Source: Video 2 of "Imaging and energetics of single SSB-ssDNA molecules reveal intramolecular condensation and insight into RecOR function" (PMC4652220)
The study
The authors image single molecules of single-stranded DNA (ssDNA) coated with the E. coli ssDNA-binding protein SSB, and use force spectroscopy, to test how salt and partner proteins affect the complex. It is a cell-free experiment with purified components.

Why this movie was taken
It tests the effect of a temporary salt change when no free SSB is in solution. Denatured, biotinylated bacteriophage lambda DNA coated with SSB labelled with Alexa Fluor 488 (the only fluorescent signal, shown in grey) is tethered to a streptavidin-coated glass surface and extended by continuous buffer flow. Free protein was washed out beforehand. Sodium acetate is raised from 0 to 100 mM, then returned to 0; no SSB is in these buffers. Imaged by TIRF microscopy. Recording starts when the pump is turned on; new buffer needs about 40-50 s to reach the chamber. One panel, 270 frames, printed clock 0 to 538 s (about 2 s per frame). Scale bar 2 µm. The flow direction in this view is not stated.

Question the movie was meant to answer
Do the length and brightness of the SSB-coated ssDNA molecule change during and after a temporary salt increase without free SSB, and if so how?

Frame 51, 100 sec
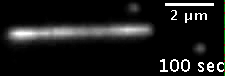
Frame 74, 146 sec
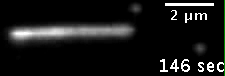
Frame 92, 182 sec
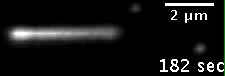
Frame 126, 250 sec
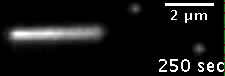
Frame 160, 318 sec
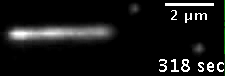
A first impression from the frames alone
The SSB-coated strand shortens by about a third and fully re-extends with no free SSB, while the coat stays continuous. Seen: the strand goes from about 5.7 µm at 100 s to 3.7 µm at 250 s, then to about 4.9 µm at 350 s and 6.3 µm at 436 s, with no gap in the SSB signal. Established: higher salt favours modes that wrap more nucleotides per tetramer, and a fully packed 35-nucleotide coat could not all convert to 65 without losing nearly half its protein. Inference: the retained tetramers probably had spare DNA to wrap, or the strand also folds through contacts between tetramers. The local acetate level is not visible, so the link to salt rests on timing and reversibility.

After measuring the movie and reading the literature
Salt reversibly shortens a protein-coated DNA strand
A single DNA strand coated with the bacterial protein SSB shrinks by over a third in a salt pulse and stretches back afterwards, as its authors already reported along with the loss of about a fifth of the protein.

SSB covers single-stranded DNA in bacteria, and each four-part unit holds more DNA when salt is high. This movie follows one coated strand through a salt pulse with no spare SSB in solution.

The shortening is real. The strand measures 5.75 µm at 100 s, 3.80 at 250 s, 4.89 at 350 s and 6.12 at 436 s, close to the first reader's values and robust to the edge threshold. All 3 filmed strands, one per movie, shorten, and both strands followed after salt removal re-extend. The authors average eight at this dose. What was never filmed is a buffer switch without salt, so the cause rests on timing, dose and reversal. Against a tidy account, 0.6-0.8 µm is lost before salt should arrive, and the free end later jumps, as if released from the glass.

No dark gap opens, but that does not mean that the coat stays whole. Every frame is rescaled, so I used the two fixed spots as a reference. Relative to frames 6-45 the strand falls to 0.70 and ends at 0.84; relative to the first five frames no loss can be detected. The movie alone therefore cannot settle it. The authors' plot can: about 20% of the SSB leaves.

That weakens the reader's inference. At 100 mM the footprint grows from about 43 to about 60 nucleotides, so complete conversion would keep about 72% of the protein. The DNA released by departing SSB could supply most of what the rest wraps; spare DNA is possible but not needed. This is my arithmetic, across different labels and DNAs. Tweezers work found the same trade, some SSB leaving while the rest wraps more, triggered by removing free protein. Wrapping alone would predict a length near 0.72 of the start, and I find 0.61-0.65, so extra folding is likely. Folding by contacts between SSB units is the authors' own proposal. Bare DNA also shortens with salt, and this movie cannot separate that contribution.

The finding is the paper's stated result in text, montage and plot. One leftover is that both washed strands end longer than they began. The authors' averages do not show it, and sticking, or loss of SSB under enough tension, since bare DNA is then the longer form, could explain it. Interest is low.

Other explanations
1. Coat fully retained with spare DNA to wrap (first reader): about 10%. For: no gaps; my brightness with frames 1-5 as baseline shows no detectable loss. Against: authors' N=8 loss; start footprint nearer 43 than 35 nt. Partial spare DNA is not excluded.
2. Contacts between tetramers with little wrapping change: about 10%. For: shortening exceeds the footprint ratio, even at 100 mM. Against: footprint does rise.
3. SSB loss followed by bare-DNA folding: about 10% as main cause. For: SSB is lost, and bare ssDNA itself shortens with salt (Fig 4C). Against: SSB-coated curves lack hysteresis, though at 750 mM some remains at low force; shortening occurs at constant intensity with free SSB. Those controls had free SSB, which this movie lacks.
4. Charge screening of the polymer: contributes, size not separable; salt-shortened bare ssDNA in Fig 4C is consistent with it.
5. Flow change or surface sticking: under 5% for the main change. It may explain the early drift and late jump, not 8-molecule averages.
6. Display scaling or compression: excluded for the length change, real for brightness and fine texture.

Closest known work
Nearest: PMC4652220, the source (opened): same molecule and result, including the SSB loss and bridging proposal. Nothing is left as new except the reader's spare-DNA wording, which is untested.
PMC7897507 (passages opened): tweezers on 8.1-knt-scale ssDNA. Removing free SSB makes excess tetramers leave while the rest wrap more and the DNA shortens; reversible on adding protein. Same: loss allows wrapping. Differs: trigger is protein removal, not salt; fixed tension.
PMC12143593 (passages opened): disordered linker drives higher-order SSB compaction; relevant to the proposed linker test. Differs: phase separation.
PMC4582245 (abstract only): wrapping modes of SSB by force and fluorescence.
PMC3912175 (abstract opening only): RPA exchange on DNA curtains.

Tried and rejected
A fixed 40-grey threshold failed by catching a spot and scale bar; replaced by contiguous half-level tracing. Raw summed intensity rejected: every frame is rescaled. Spot-normalised intensity kept only as weak evidence, because it depends on the baseline frames. Exact duplicate frames: none. Tether drift: under 0.3 µm. Free-end bright patch as an SSB cluster: rejected, since it recurs at a fixed place and is partly a compression-block edge. 35-to-65 nt packing argument: set aside for the measured 43-to-60 nt at 100 mM. Video 1 intensity: not measured, rendered colour map. Video 1 length: outer contour only.

